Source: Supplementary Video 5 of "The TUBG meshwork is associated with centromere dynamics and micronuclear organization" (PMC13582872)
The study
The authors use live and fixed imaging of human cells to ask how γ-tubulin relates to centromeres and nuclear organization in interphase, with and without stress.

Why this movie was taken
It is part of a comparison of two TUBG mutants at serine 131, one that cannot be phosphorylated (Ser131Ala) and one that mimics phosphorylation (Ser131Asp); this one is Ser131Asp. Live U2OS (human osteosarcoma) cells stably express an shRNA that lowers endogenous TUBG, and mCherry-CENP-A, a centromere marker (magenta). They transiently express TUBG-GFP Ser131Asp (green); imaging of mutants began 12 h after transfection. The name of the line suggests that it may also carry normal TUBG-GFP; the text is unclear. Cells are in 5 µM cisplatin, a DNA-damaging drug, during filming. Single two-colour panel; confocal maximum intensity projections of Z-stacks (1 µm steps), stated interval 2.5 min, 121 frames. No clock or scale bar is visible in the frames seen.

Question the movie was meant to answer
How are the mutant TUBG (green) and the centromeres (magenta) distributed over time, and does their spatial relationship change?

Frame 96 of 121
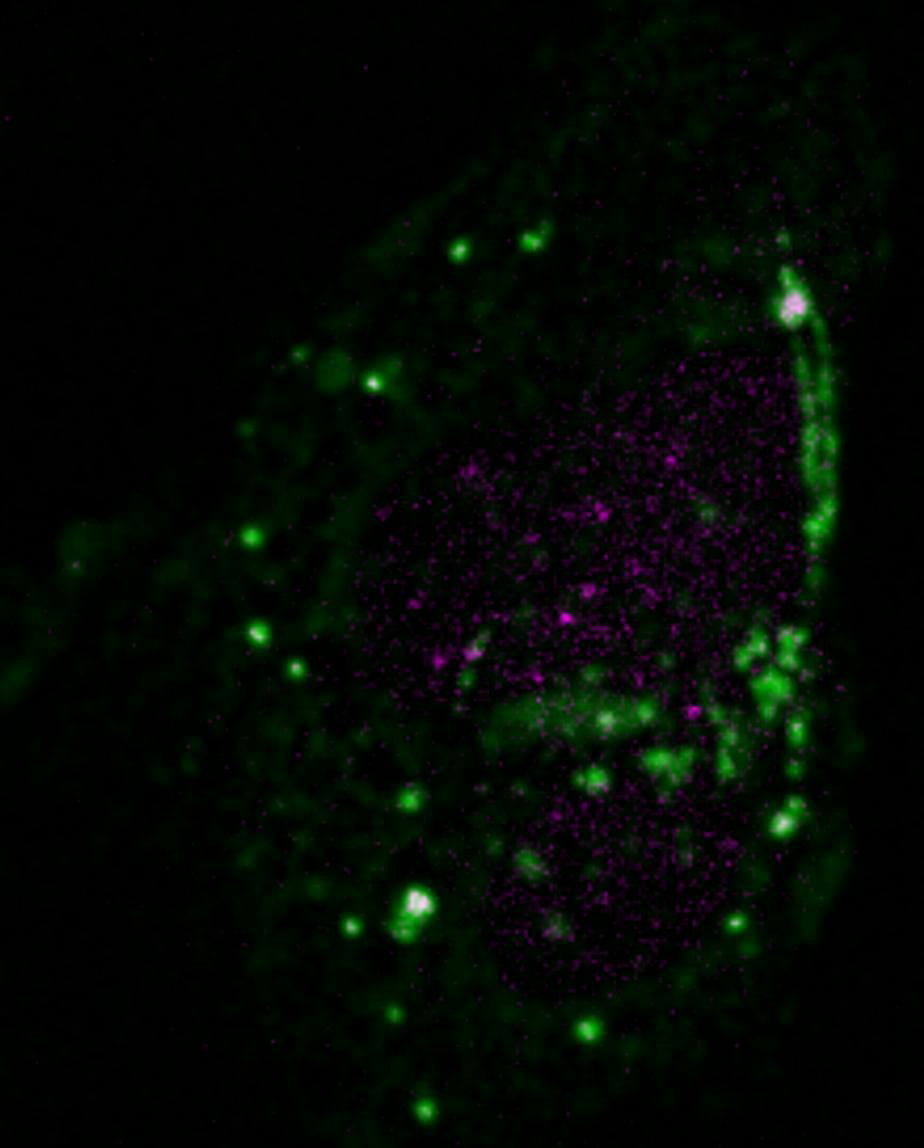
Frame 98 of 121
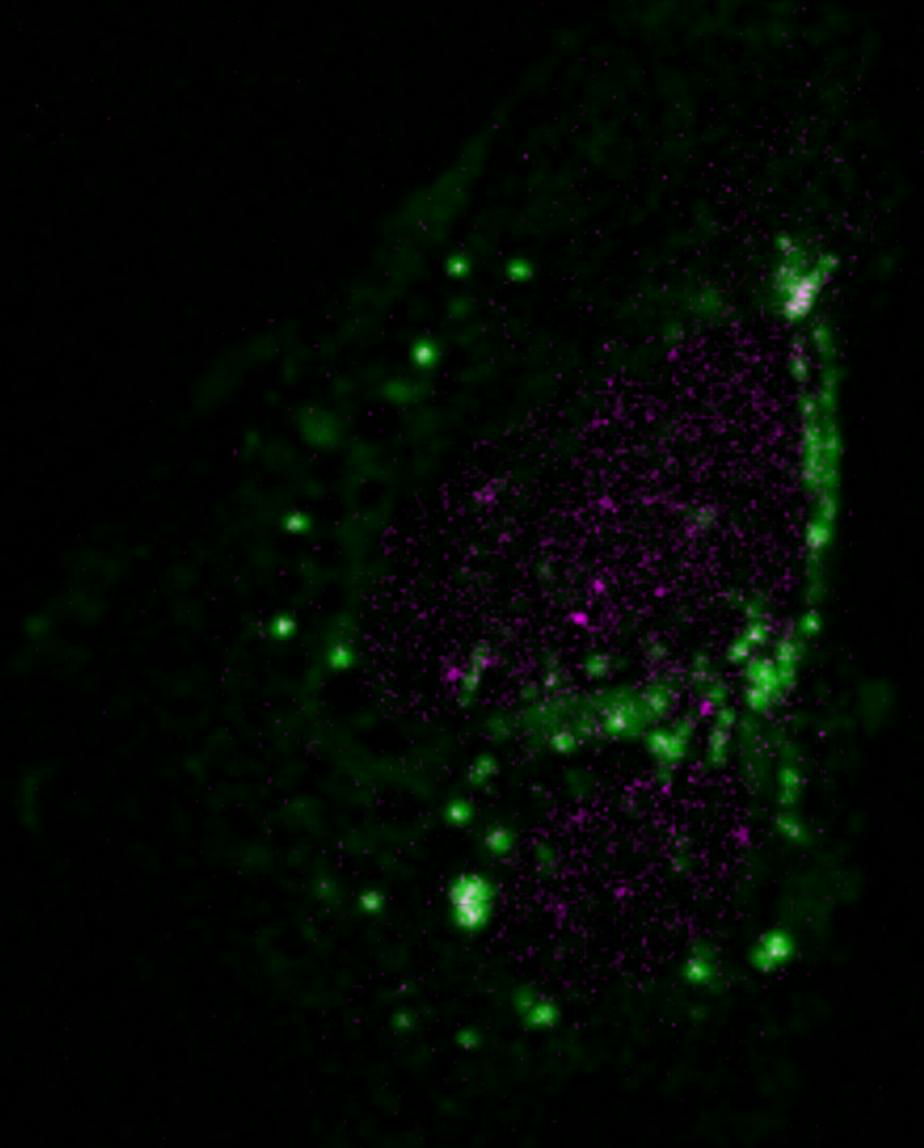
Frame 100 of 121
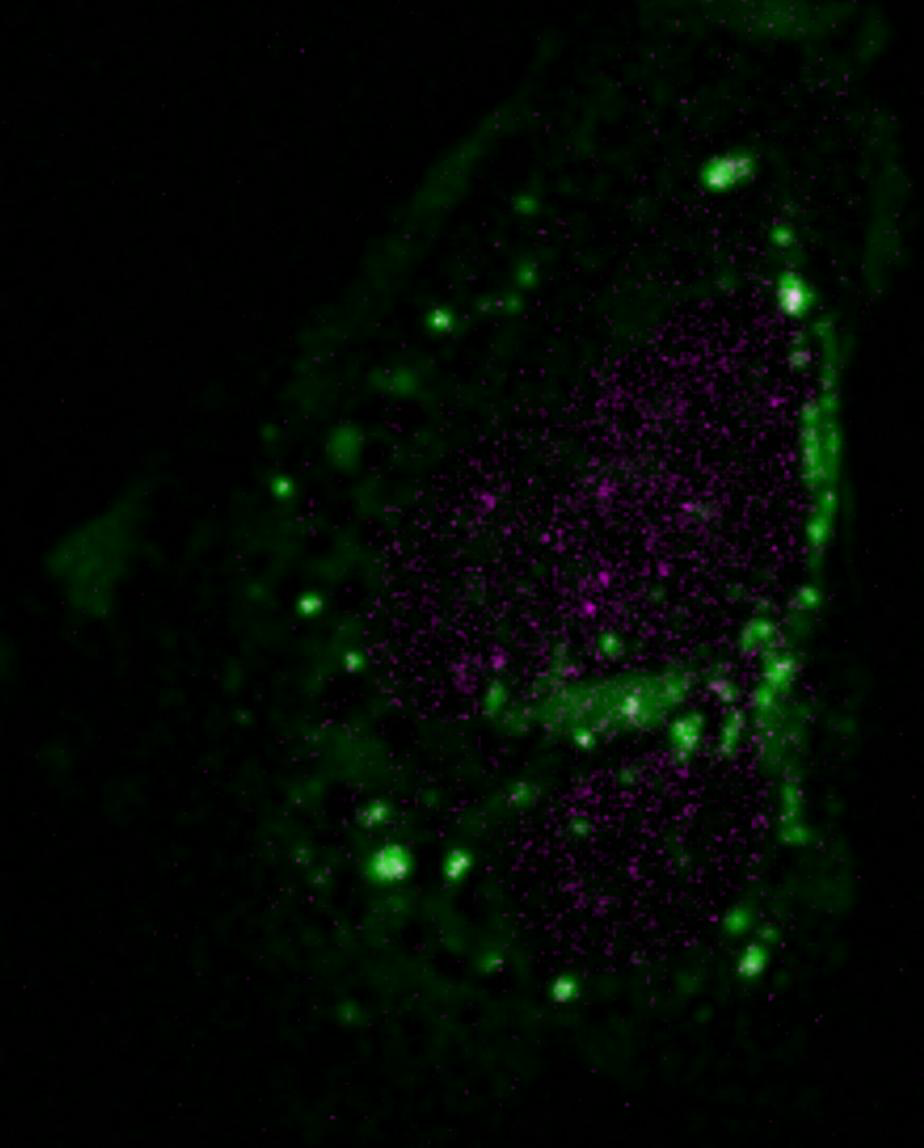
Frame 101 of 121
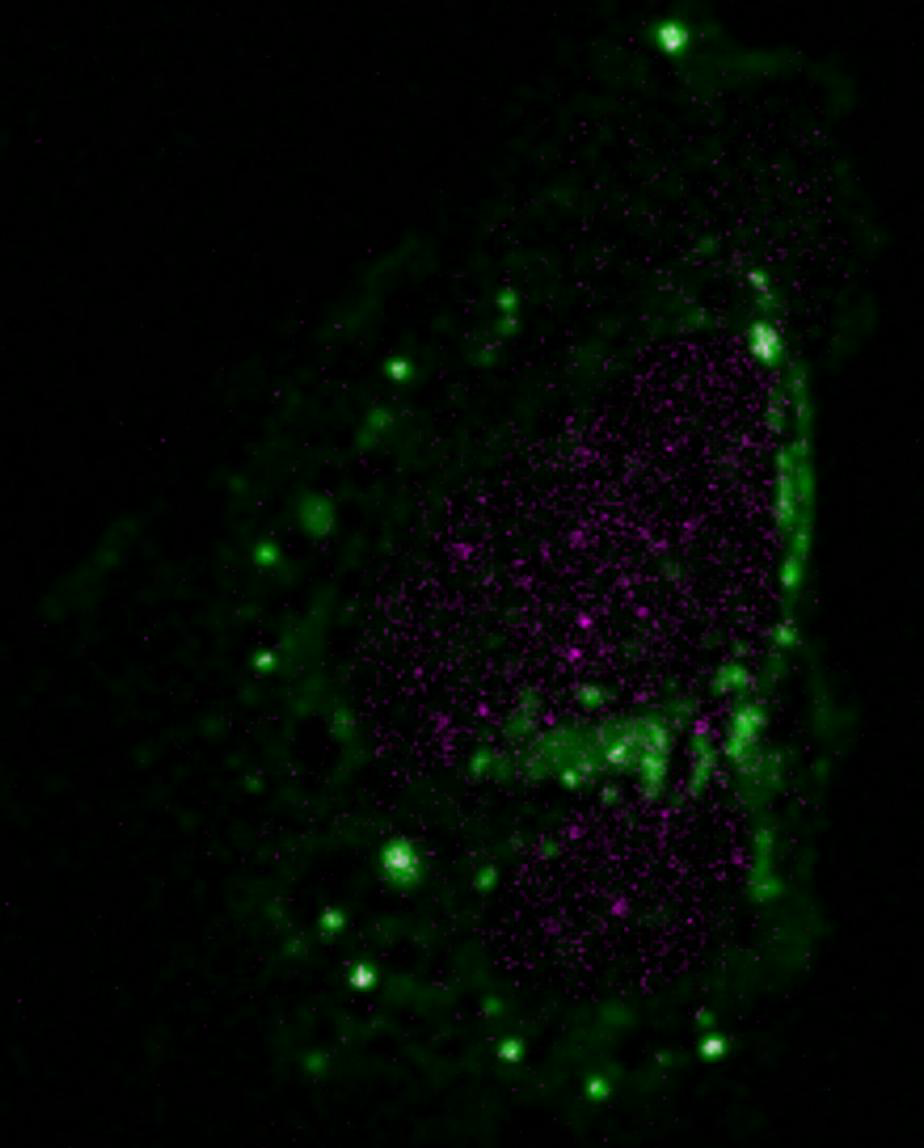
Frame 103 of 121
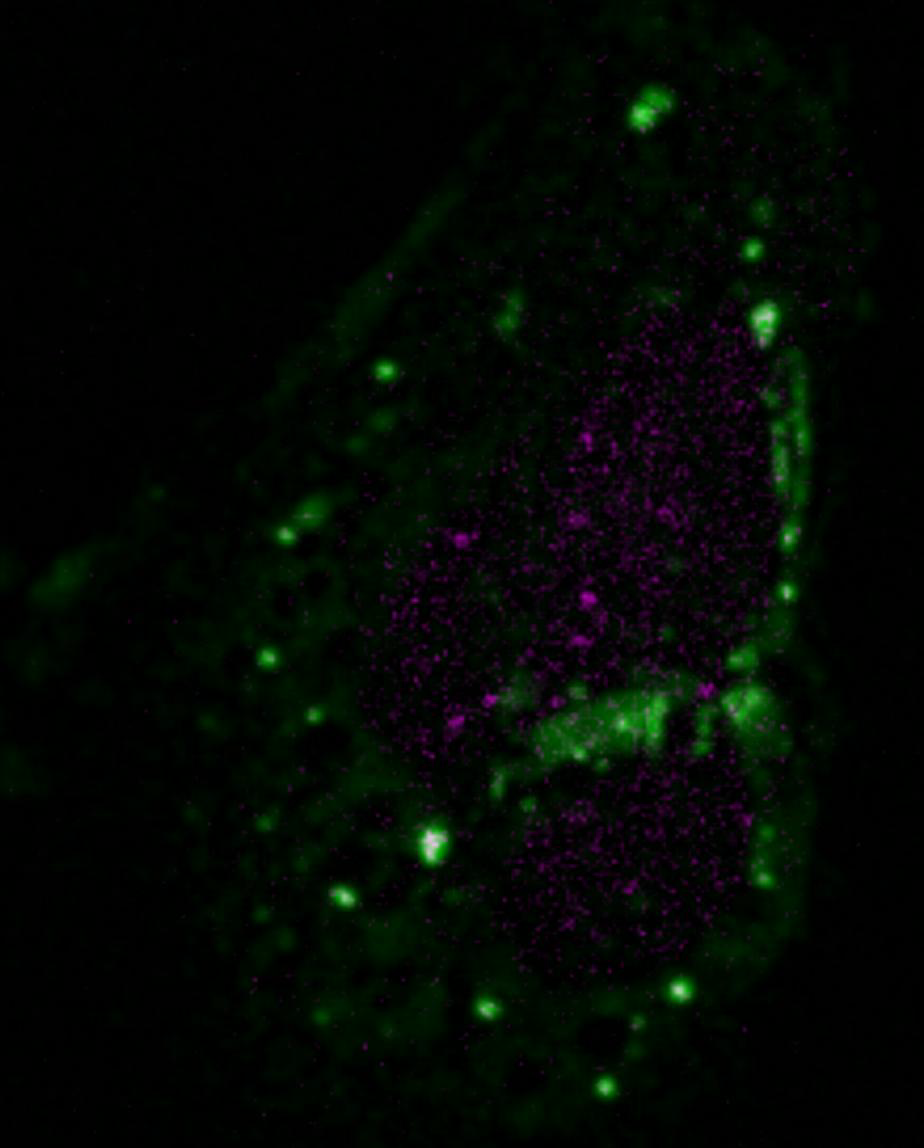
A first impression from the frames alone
TUBG pools flank the nuclear neck on both sides, as a partial belt or collar would. Seen: the indentation bar lies on one side of the neck and a separate far-side cluster on the other from about frame 96-103. The latter becomes a smooth patch, and both persist to frame 121 with the neck centromere between them. The notes follow the pools separately. Inference: TUBG may mark a collar around the constriction, perhaps with microtubules or actomyosin that shape it. Equally, two concavities in the nucleus could trap thick cytoplasm, giving two pools without force. The neck formed by frame 9, long before the far-side pool, so the full arrangement did not cause the initial stretching.

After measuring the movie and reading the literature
Two protein pools flank a pinched nucleus
In one drug-treated cell, two bright pools of mutant gamma-tubulin lie on opposite sides of a pinched part of the nucleus and move along with that region, but the movie does not show that they join into a collar or shape the nucleus.

This rests on one cell in one movie. The deciding tests, a soluble volume marker and height information, were not imaged, and the published panel of this cell, Fig. 6b, could not be opened.

The nucleus is bilobed, with a pinched region carrying one centromere. Late in the movie a bar of mutant gamma-tubulin lies on one side of that centromere and a smaller patch on the other. The patch was segmented in 16 of 16 frames from 105 to 120 and found after puncta removal in 9 of 9 late frames checked. The pools are about 3-5 times the rim by segmented medians and 5-7 times by box means. The patch keeps a near-fixed offset from the centromere, with step correlations near 0.8. No other nuclear landmark was compared, so this shows travel with the region, not binding to the neck.

The onset needs correction. A dimmer far-side object is present in 13 of 13 sampled frames from 44 to 80, well before frame 96, although it ranks among the brightest six maxima in only 5 of 9 early frames checked. Frames 82-104 are crowded with rods and puncta, so early and late patches may or may not be the same.

The collar is not supported. Rods cross the neck in frames 87-105, then the lowest point of the profile between the pools falls to 2.4 in frames 116-121, in a projection where a bright belt inside the stack should appear. Yet green a little below the centromere averages 12, about rim level, and a small spot gives 14 at the centromere in frame 117. A weak or partial bridge therefore cannot be excluded. The indentation is visible from frame 1, so the bright pools did not start it; whether they tighten it is untested.

The best account is two cytoplasmic pools in two concavities. Early low red in both pools fits. Late red does not separate pools from nucleus, and comparable green maxima occur away from the neck, which weakens any claim of selectivity. Thickness alone explains the excess poorly in a maximum projection, but is not ruled out.

None of five other movies shows the pair; only Video 7 has lobed nuclei, with a different reporter and treatment. The source describes foci, gamma-tubules and a centrosome-nuclear bridge, and microtubule rings around nuclei are known under paclitaxel. What is left as new is a far-side pool in one cell: modest.

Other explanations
1. Cytoplasmic volume alone, about 20%. For: pools lie in indentations; thin rim can under-read by partial volume. Against: 3-7-fold excess over rim in a maximum projection. The deciding test, a soluble marker, was not imaged.
2. Far patch newly assembled from transient rods and puncta, about 13%. For: the smooth bright patch appears as rods clear, frames 98-107; the early patch is in the top six maxima in only 5 of 9 frames. Against: far-side object in 13 of 13 sampled frames 44-80, with offset converging to the late position.
3. Partial or closed collar, about 7%. For: two-sided layout; rods crossing in frames 87-105; rim-level green 35 px below the neck centromere (12.3); narrower late gap. Against: lowest profile value 2.4 in frames 116-121, although that minimum is one point on one line; the indentation precedes the bright pools. No force or height information.
4. Golgi, endosome or overexpression aggregate, about 3% as the sole account; compatible with the best one. No organelle marker.
5. Projection or display artefact, about 2%: no saturation in frames checked, and persistence over 16 frames.

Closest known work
Nearest opened: PMC13582872 (source, in part): same cell, same protein, foci, gamma-tubules and centrosome-nuclear bridge. Left as new, in one cell and pending Fig. 6b: a second pool on the far side of the neck.
PMC12863304 (opened, one passage): paclitaxel bundles microtubules into rings around the nucleus; Tau bundles close to nuclei go with nuclear shape change. Same idea of cytoskeleton beside a deformed nucleus; differs in protein and cause.
PMC11862694 (opened, keyword passages): same group, U2OS; TUBG loss impairs lamin B at the envelope. No neck or pools in those passages.
PMC7290758 (opened, keyword passages): compact Golgi near the centrosome or spread around the nucleus by cell-cycle stage; relevant to the near-side mass only.
PMC4377574 (abstract opening only): invadopodial actin indents melanoma nuclei.
PMC4118101, PMC6214090 (search hits, not opened): nuclear gamma-tubulin and its meshwork.

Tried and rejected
True neck width from red averages: too noisy after frame 96; pool-to-pool gap used instead, line-dependent. Video 4 (Ser131Ala) as control: round nucleus, no neck. Video 6 as repeat: too tightly cropped. Video 7 groove brightness: whole-field only, smoothed maximum about 2.0-2.4 times the median in frames 18-40, not matched in reporter, imaging or treatment. Fig. 6 could not be opened. Uniqueness of the patch as a bright site: rejected. Earlier wording that volume alone was unlikely and that almost nothing bridges the neck: narrowed after rechecking checks.

